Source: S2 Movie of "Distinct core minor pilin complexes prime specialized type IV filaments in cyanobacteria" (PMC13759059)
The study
The authors classify the pilin proteins of cyanobacteria by predicted structure, delete sets of minor pilin genes (low-abundance pilus subunits) in the unicellular cyanobacterium Synechocystis sp. PCC 6803, and compare pili, motility and DNA uptake between the strains.

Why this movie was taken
It is one of seven example movies, one each for the wild-type background and six minor pilin mutants. This one shows live cells lacking pilA5 and pilA6. The major pilin PilA1 carries a cysteine (T77C) labelled with Alexa Fluor 488 maleimide, so pili appear green; chlorophyll autofluorescence, recorded separately, marks the cell bodies (shown in red, judging by the frames). Cells were labelled for 2 h, washed, and immobilised on a 2% agar pad; confocal microscope, 60x oil objective. Recorded for 10 s at 0.5 frames per second, played at 5x real time, so some file frames are likely repeats. Single panel with a clock in seconds; scale bar 5 µm.

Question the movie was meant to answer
In cells without PilA5 and PilA6, what do the surface pili look like (number, length), and do they change over 10 s?

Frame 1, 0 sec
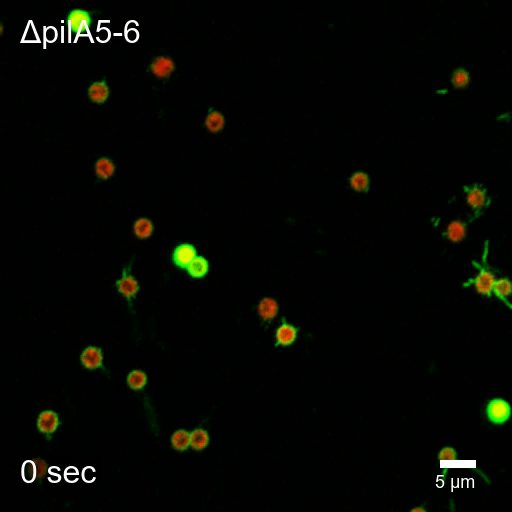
Synechocystis is a spherical cyanobacterium that crawls and takes up DNA using type IV pili, fibres of thousands of PilA1 subunits. In type IV pilus systems generally, an inner-membrane motor adds pilins from a membrane pool at the fibre base, the fibre exits through an outer-membrane secretin, and a retraction ATPase returns subunits to the pool. Minor pilins can help start assembly or sit at the tip. Earlier work tied PilA5 to DNA uptake but not to motility, so the test here is whether losing PilA5 and PilA6 alters the fibres themselves.

The mutant still exports and polymerises PilA1. Several cells carry labelled fibres, mostly stubs of about 1 µm or less, though one clustered cell extends a pilus about 4 µm long. Piliation is uneven, with many neighbours showing few or no fibres in this optical plane. Fluorescent rims suggest labelled PilA1 in the envelope, perhaps including retracted subunits, although other surface thiols could contribute. Chlorophyll marks the thylakoids of most cells; the few cells filled with dye are probably dead or leaky, their internal thiols exposed to maleimide. Segments apart from cells may be shed pili or fibres partly out of focus. One frame cannot show whether any pilus is extending or retracting.

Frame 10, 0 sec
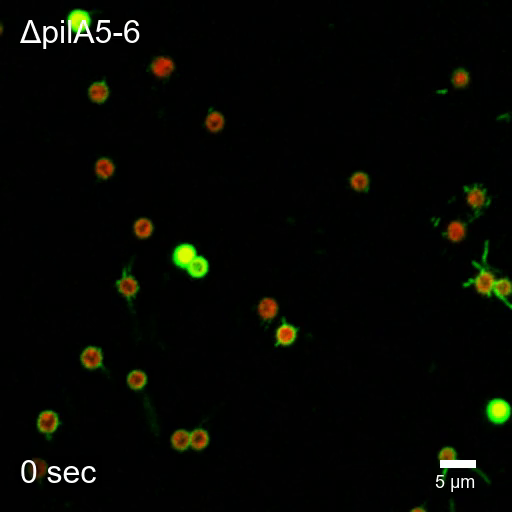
The pili show no detectable change, and because the clock still reads 0 sec this is almost certainly the same exposure repeated for playback, with slight differences from video compression. The clustered cell's long pilus and its shorter neighbours keep the same length, angle and attachment, and the stubs on the other piliated cells match too. The faint detached segments also stay in place.

This stillness says nothing about whether pili lacking PilA5 and PilA6 are static, since little or no biological time has passed. In other type IV pilus systems, fibres often extend or retract at tenths of a micrometre to about a micrometre per second, so a pilus moving at such speeds could change visibly within one real 2 s sampling step. The next clock advance is therefore the first test of dynamics.

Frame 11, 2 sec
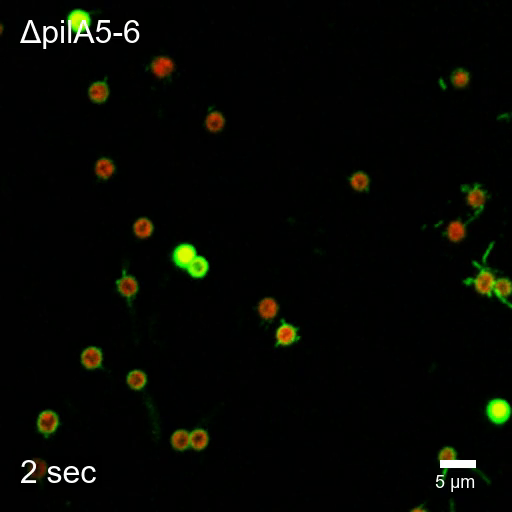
The mutant's pili swing about within 2 s, but clear extension or retraction is not evident. The clustered cell's long pilus tilts by roughly 15–20° while staying about 4 µm long, as expected if thermal motion and fluid flow pivot a fibre anchored at its base. A motor adding or removing PilA1 would mainly change its length.

A segment about 1.5 µm long beside another cell rotates by roughly 75°, from obliquely facing the cell to nearly tangential to it, and shifts about 1 µm without changing length. It is therefore not stuck to the agar, and is either a shed fragment or the visible part of a loosely tethered pilus. The fibre between the paired cells looks more continuous, and small segments near them rearrange.

Stubs come and go in both directions. The bright-rimmed mid-field cell gains a bright side stub of under 1 µm, while a faint piece that lay about 2 µm off that side is gone, so the stub could be a short extension, a pilus swinging into focus or a loose piece meeting the cell. A stub-bearing cell near the dye-filled pair has a sharp 2 µm fibre blur away, as swinging out of the thin plane would do. Cell bodies stay put, so no pilus visibly pulls one.

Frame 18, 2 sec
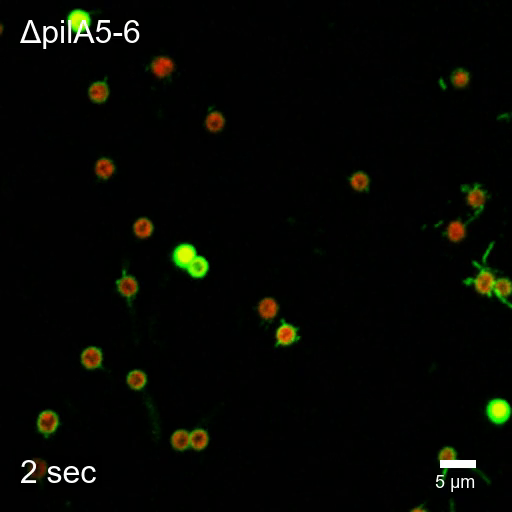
The pili show no detectable change: the clock still reads 2 sec, and the long pilus, the stubs and the loose segments all match the previous view, so this is almost certainly the same exposure repeated. It adds no evidence for or against extension or retraction without PilA5 and PilA6.

The repeated view does qualify the estimate of fibre length. A faint, diffuse streak runs roughly 6–7 µm away from one lower cell that otherwise looks nearly bare. It is probably a long pilus, or several, lying partly outside the focal plane or blurred by swinging during the scan, so the mutant may make longer fibres than the sharp stubs suggest. The clustered cell's long pilus is dim near its base and bright over its outer 3 µm or so. Its base probably leaves the focal plane, so the attachment assumed earlier is likely but not directly resolved.

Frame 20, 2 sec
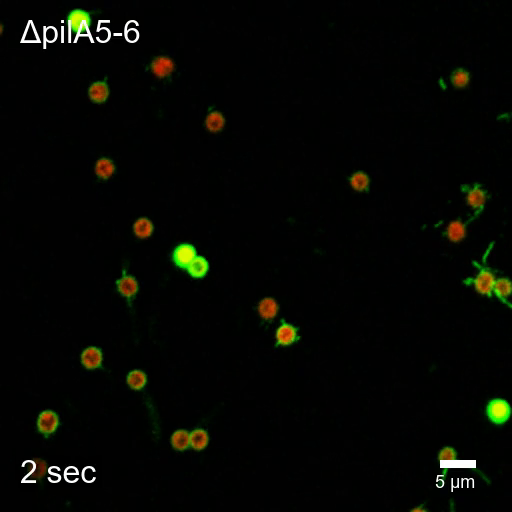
The pili again show no detectable change. The clock still reads 2 sec, and the stubs, the clustered cell's long pilus and the loose segments keep the same positions and shapes, so this is almost certainly another repeat of the same exposure. It cannot tell us whether pili lacking PilA5 and PilA6 extend or retract.

The view does add a little on length. The cell touching the clustered one seems to have a fibre beside it that runs out of the field after about 3 µm, and a cell near the lower edge has fibre segments beyond its body, partly hidden by the scale bar. If these are attached, which is not resolved, several mutant cells build PilA1 fibres longer than the common stubs. That would suggest PilA5 and PilA6 are not strictly required for elongation, although a comparison with the parent strain is needed to judge whether length or number is reduced.

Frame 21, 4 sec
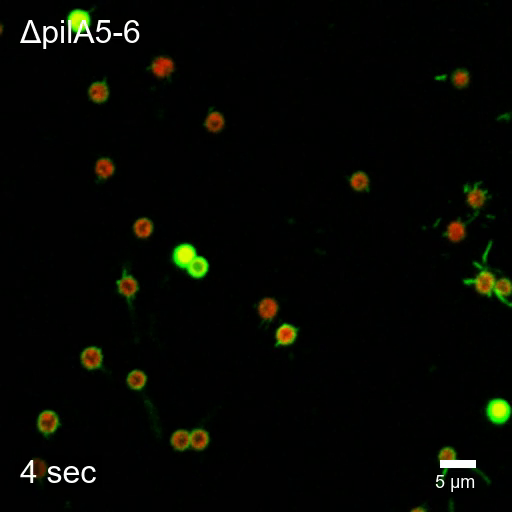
The mutant's pili keep swinging, and one cell now loses visible fibre in a way that could be retraction but does not prove it. The bright-rimmed mid-field cell keeps its lower and upper side stubs but loses a top stub of about 1 µm and the side stub that had only just appeared at 2 sec. Retraction could do this within 2 s, but so could tilting out of the focal plane. A faint piece under 1 µm long now lies about 1.5 µm outside the same cell, so shedding, or a loose piece wandering around the cell, also fits the short-lived side stub.

The paired cells' fibre still runs up to the base of the upper cell, but its bright end there has gone and a separate segment about 1 µm long appears beside it. The apparent bridge is probably overlapping pili that shift against each other, or a fibre whose end has broken off, rather than one stable link. On the clustered cell, the bright outer part of the long pilus stays about 3 µm long, and a blurred side pilus sharpens without its tip advancing, so neither shows motor-driven length change.

The loose segment turns again by about 75°, now pointing at its neighbouring cell across a gap of about 0.5 µm, with its length still about 1.5 µm. Staying close could mean a tether with an unseen base, or a shed fragment confined between agar and cell.

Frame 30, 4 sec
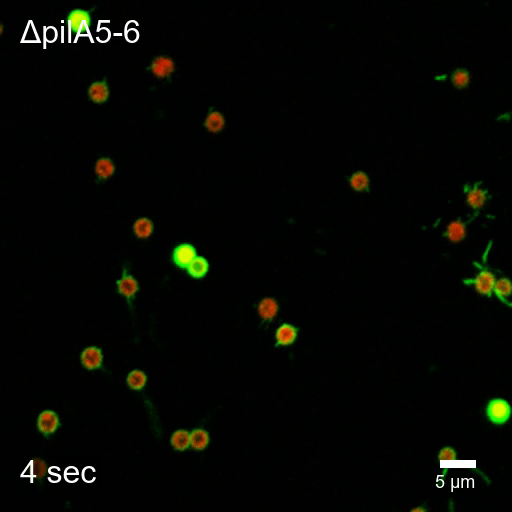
The pili show no detectable change. The clock still reads 4 sec, and the stubs, the clustered cell's long pilus and the loose segments match the previous view, so this is almost certainly the same exposure repeated. It cannot settle whether the fibres that vanished earlier in this mutant retracted or tilted out of the focal plane.

The repeated view does support the idea that some cells lacking PilA5 and PilA6 make long fibres. The nearly bare lower cell still has its diffuse streak of about 6–7 µm, so that signal has lasted through the clock advance from 2 to 4 sec. A stub-bearing cell on the same side of the field also trails a very faint, broken streak about 6 µm beyond its body. Both are probably pili lying mostly out of focus or blurred by swinging, although neither can be traced continuously to its cell.

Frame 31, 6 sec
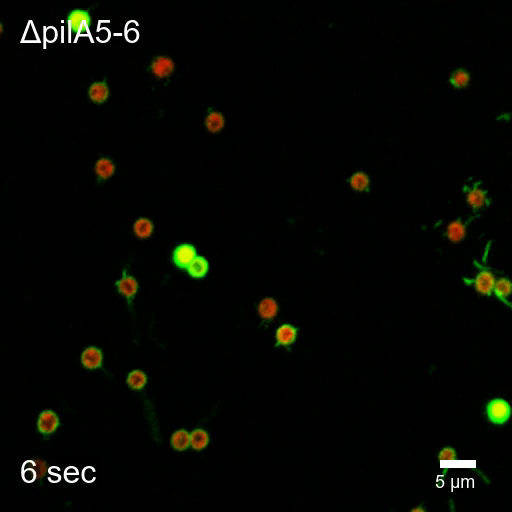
A fibre piece comes to lie against a mutant cell here, and this looks more like binding or folding than retraction. The loose segment of about 1.5 µm that was pointing at its neighbouring cell is gone, and a bright patch now sits on that cell's rim on the same side. The patch is about 1.3 µm long, close to the segment's size and brightness, lies along the rim, and holds roughly two thirds or more of the segment's signal, while the rest of the rim does not brighten. A shed fragment that settled on the cell, or a tethered pilus folded flat against it, explains this most simply. Retraction at about 1 µm/s could also bring a tip in this far within 2 s, a speed known from other type IV pilus systems, but it should have left a shorter stub or returned PilA1 that spreads in the membrane. No connecting fibre was resolved.

Elsewhere the pili mostly wobble. The clustered cell's long pilus keeps its bright outer length of about 3 µm, and its side stub bends. The lower paired cell's fibre now ends clear of the upper cell. The segment beside their gap disappears, while a stub of similar size shows again on the upper cell's side, so some missing pieces may simply have moved.

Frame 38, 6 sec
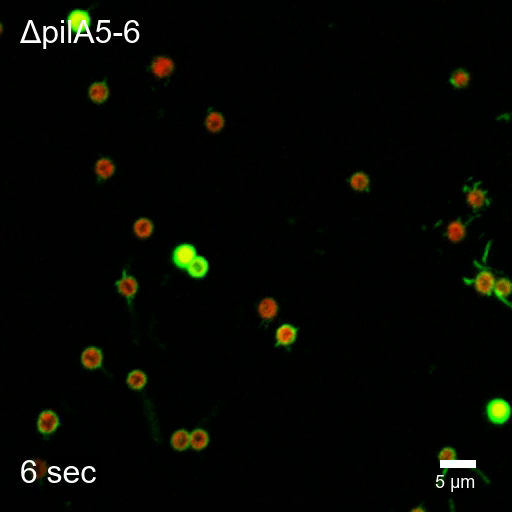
The pili show no detectable change. The clock still reads 6 sec, and the stubs, the clustered cell's long pilus and the bright rim patch all match the previous view, so this is almost certainly the same exposure repeated. Whether that patch is an adhering fragment, a folded pilus or a shortened one stays open until the clock advances.

The repeated view does strengthen the case for long fibres in this mutant. The nearly bare lower cell has shown its diffuse streak of about 7 µm at all four clock times so far, and the stub-bearing cell above it still trails a faint, broken one. Fibres that persist beside the same cells for at least 6 s are unlikely to be freely drifting debris. They are probably tethered pili, mostly out of focus, that have not fully retracted over that time.

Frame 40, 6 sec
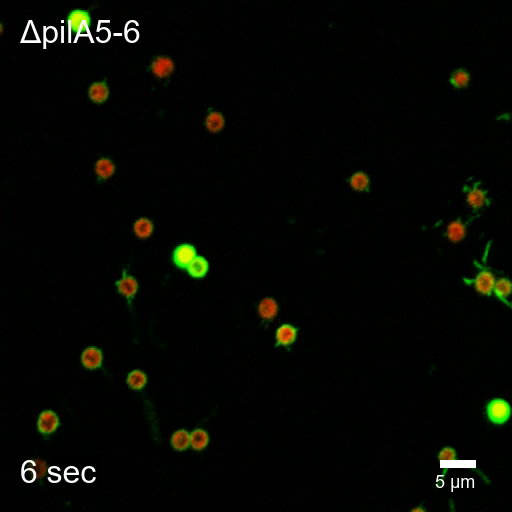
The pili show no detectable change. The clock still reads 6 sec, and every stub, the clustered cell's long pilus and the rim patch match the previous view, so this is almost certainly the same exposure again and adds nothing on whether pili lacking PilA5 and PilA6 retract.

The view does show how uneven piliation is among intact cells. In the sparser group around the dye-filled pair, most cells carry only one or two faint stubs of about 1 µm or less, and one shows none, whereas the cells near the clustered one bear several brighter fibres. All share the genotype, so losing the two pilins does not by itself set how many pili a cell displays. The difference may reflect each cell's motor activity, fibres sheared off during washing, or pili lying outside the thin focal plane.

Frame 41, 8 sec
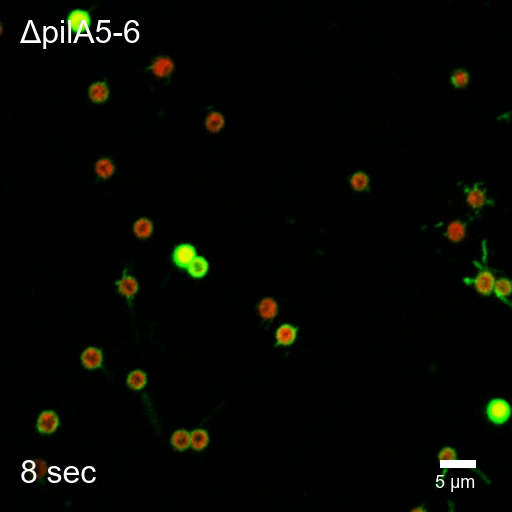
The mutant's pili keep swinging on their anchors, and none shows a clear change in length over these 2 s. The clustered cell's long pilus tilts back by roughly 15° and bows slightly, while its bright outer part stays about 3 µm long, so Brownian bending explains this better than a motor adding or removing PilA1.

The nearly bare lower cell's diffuse streak narrows slightly and shifts by little more than 0.1 µm. Its near end brightens while its far end fades back by about 1 µm, to roughly 7 µm from the cell. A fibre or bundle tilting through the focal plane would do this, although a small retraction or a sliding fragment cannot be excluded. One of the touching cells nearby shows a clearer, sharper faint streak of about 5 µm. Its tip was already at nearly the same distance at 2 sec, only dimmer, so this is a fibre coming into focus and not extension.

The side stub on the upper cell of the piliated pair swings outward, and the fibre between the two becomes broken. The rim patch beside the vanished segment stays about 1.3 µm long and turns slightly along the rim, as a piece lying on the surface could. The lower stub of a cell near the field's lower edge drops out of view, through retraction, shedding or loss of focus.

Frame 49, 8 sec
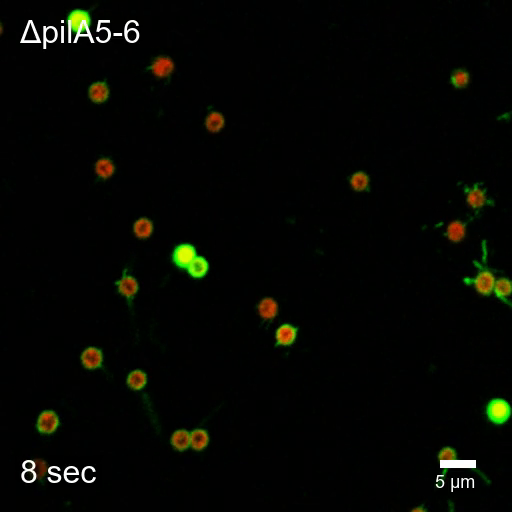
The pili show no detectable change. The clock still reads 8 sec, and the stubs, the clustered cell's long pilus and the diffuse streaks match the previous view, so this is almost certainly the same exposure repeated. It cannot test whether pili lacking PilA5 and PilA6 extend or retract.

Two neighbouring mutant cells near mid-field do show why fibre counts need care. The lower cell has a bright rim and short, tapered stubs on opposite sides, while the upper has a weak rim and several thin, faint fibres of about 1 µm on its underside. The lower cell might hold more labelled PilA1 in its envelope and less in fibres, but focus could also contribute. The upper cell's chlorophyll fills its disc more evenly, as expected if the optical plane cuts its peripheral thylakoids off-centre. Rim brightness is therefore not a reliable measure of the PilA1 pool here.

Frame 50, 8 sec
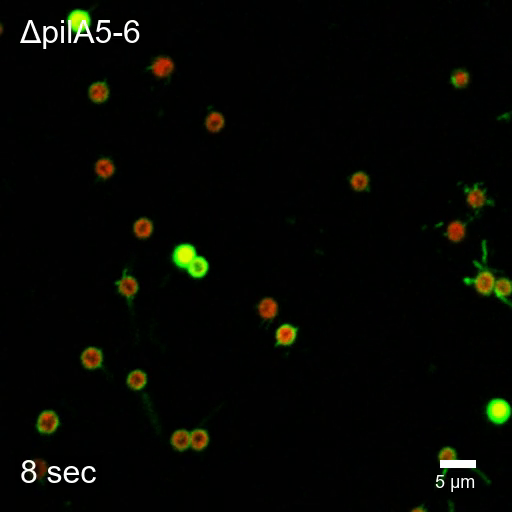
The pili show no detectable change. The clock still reads 8 sec, and the stubs, the clustered cell's long pilus and the diffuse streaks all match the previous view, so this is almost certainly the same exposure repeated. It adds no evidence for or against extension or retraction without PilA5 and PilA6.

The stub-bearing cell to one side of the dye-filled pair does suggest what some stubs are. Its lower stub tapers and fades over about 2–3 µm, in line with the faint, broken streak noted earlier, whereas its upper stubs have more distinct ends. The lower stub is therefore probably the in-focus base of a longer pilus, or a bundle, that leaves the optical plane or blurs as it swings. If other stubs are similar, the first impression of mostly short fibres underestimates how far this mutant polymerises PilA1. Some stubs may still be truly short.

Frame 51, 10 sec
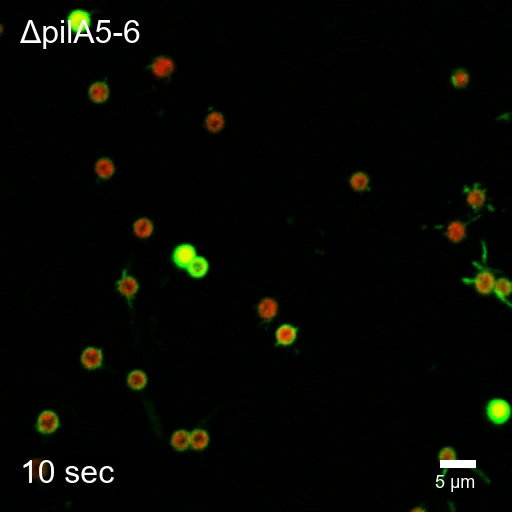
The mutant's pili go on swinging without clear extension or retraction. The touching cell's faint streak turns by only a few degrees and still reaches about 4–5 µm, as a fibre pivoting in and out of focus would. The nearly bare cell's long streak dims but keeps its direction, and its far end is again visible to between 7 and 8 µm from the cell, so its slightly shorter look at 8 sec was probably focus and not lasting retraction. The clustered cell's long pilus bows while still showing about 3 µm of bright fibre.

On the upper cell of the piliated pair, one stub now looks separated from the body, either because its base left focus or because it is a loose piece moving around the cell, as similar pieces there have come and gone before. The lower cell's fibre toward it looks more continuous again but ends about 0.5–1 µm short.

Over 10 s, cells lacking PilA5 and PilA6 show uneven piliation, with short stubs and some fibres of several micrometres. Motion is mostly passive. The lost top stub of the mid-field cell has not returned and could be retraction, but it is unconfirmed, and the 6 sec event fits a piece settling on a cell better. Slow or rare motor activity could escape this sampling, and judging number or length needs the parent strain.

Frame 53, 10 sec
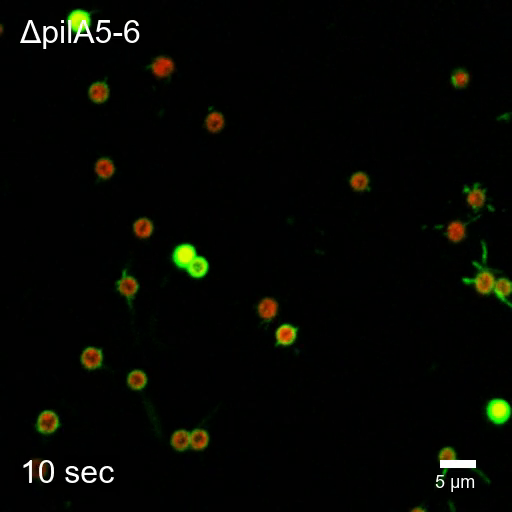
The pili show no detectable change. The clock still reads 10 sec, and the stubs, the clustered cell's long pilus and the faint streaks all match the previous view, so this is almost certainly the same exposure repeated. It gives no new test of extension or retraction in cells lacking PilA5 and PilA6.

The view does bear on the event at 6 sec. The cell with the bright rim patch still has it about 4 s after it was first seen, as an elongated piece about 1.2 µm long that has turned somewhat along the rim since it arrived. PilA1 returned to the membrane and free to diffuse would probably have begun to spread along the envelope by now, yet the rest of the rim is no brighter. A lasting patch of nearly the lost segment's length therefore fits an adhering fragment or a pilus folded against the cell better than retraction, although pilins held near a pilus base could also stay put.

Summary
Synechocystis builds type IV pili by polymerising PilA1 from an envelope pool. In type IV pilus systems generally, motors add or remove subunits at the fibre base. Cells lacking PilA5 and PilA6 still export and assemble labelled PilA1. From 0 sec, many carry stubs of about 1 µm or less, and a few appear to carry fibres of several micrometres. Between distinct clock times most pili swing, probably from Brownian motion and flow. The clustered cell's long pilus tilts at 2 sec and again at 8 sec, while its bright outer part stays about 3 µm long. Some signal disappears. A mid-field cell gains a side stub at 2 sec and has lost it, with a top stub, by 4 sec. A loose segment of about 1.5 µm turns twice, then vanishes by 6 sec as a patch of similar size and brightness appears on its neighbour's rim and stays to 10 sec, which fits an intact piece lying on the cell better than retraction. A lower-edge cell's short stub fades between 2 and 8 sec. The lost stubs could be retraction, but shedding or tilting out of focus also fit. Cell bodies stay put on the agar.

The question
The movie answers partly. Pili are present without PilA5 and PilA6, but uneven: many intact cells show a few short stubs, some show almost none, and a few show several (0–10 sec). Sharp fibres reach about 4 µm, and faint streaks extend to about 7–8 µm from the cell, although the streaks' attachment is unresolved. Over 10 s, orientation clearly changes (0 versus 2 sec, 6 versus 8 sec). Length change is not established; the mid-field cell's top stub, lost between 2 and 4 sec, is a possible but unconfirmed retraction, and no extension is convincing. In the companion movie of the parent strain, cells show roughly 2.5 times more labelled fibre and fragment area per cell outside the cell bodies, including a fibre over 10 µm long, and its pili also mostly swing. The companion movies of the ΔpilA9-12 and ΔpilX1 strains look about as sparse as this one. With one field per strain, one thin plane, 2 s sampling and unknown display scaling, this cannot establish that losing PilA5 and PilA6 alters number, length or dynamics.

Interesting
1. The mid-field cell's top stub disappears and does not return by 10 sec, whereas free swinging should sometimes bring it back, as it seems to do for a piece beside the upper paired cell. This could mean retraction, but small fragments near the mid-field cell at 4–10 sec also allow shedding. Confidence is low. Faster volumetric imaging, with and without the retraction ATPase PilT1, would test it.

2. The nearly bare lower cell's streak is broad, diffuse and present at every clock time. It may be a bundle of pili, or one long fibre swinging out of focus, so stub counts would underestimate polymerised PilA1. Confidence that it is pilus material is moderate; that it is a bundle, low. Electron microscopy and z-stacks would help.

3. Genetically identical cells differ greatly in visible pili, and rim brightness does not track fibre number. Motor activity, PilA1 supply or shearing during washing could differ between cells. Confidence in the visible unevenness is high, in any cause low. Whole-cell stacks, gentler washing and a PilA1 expression reporter would separate these.

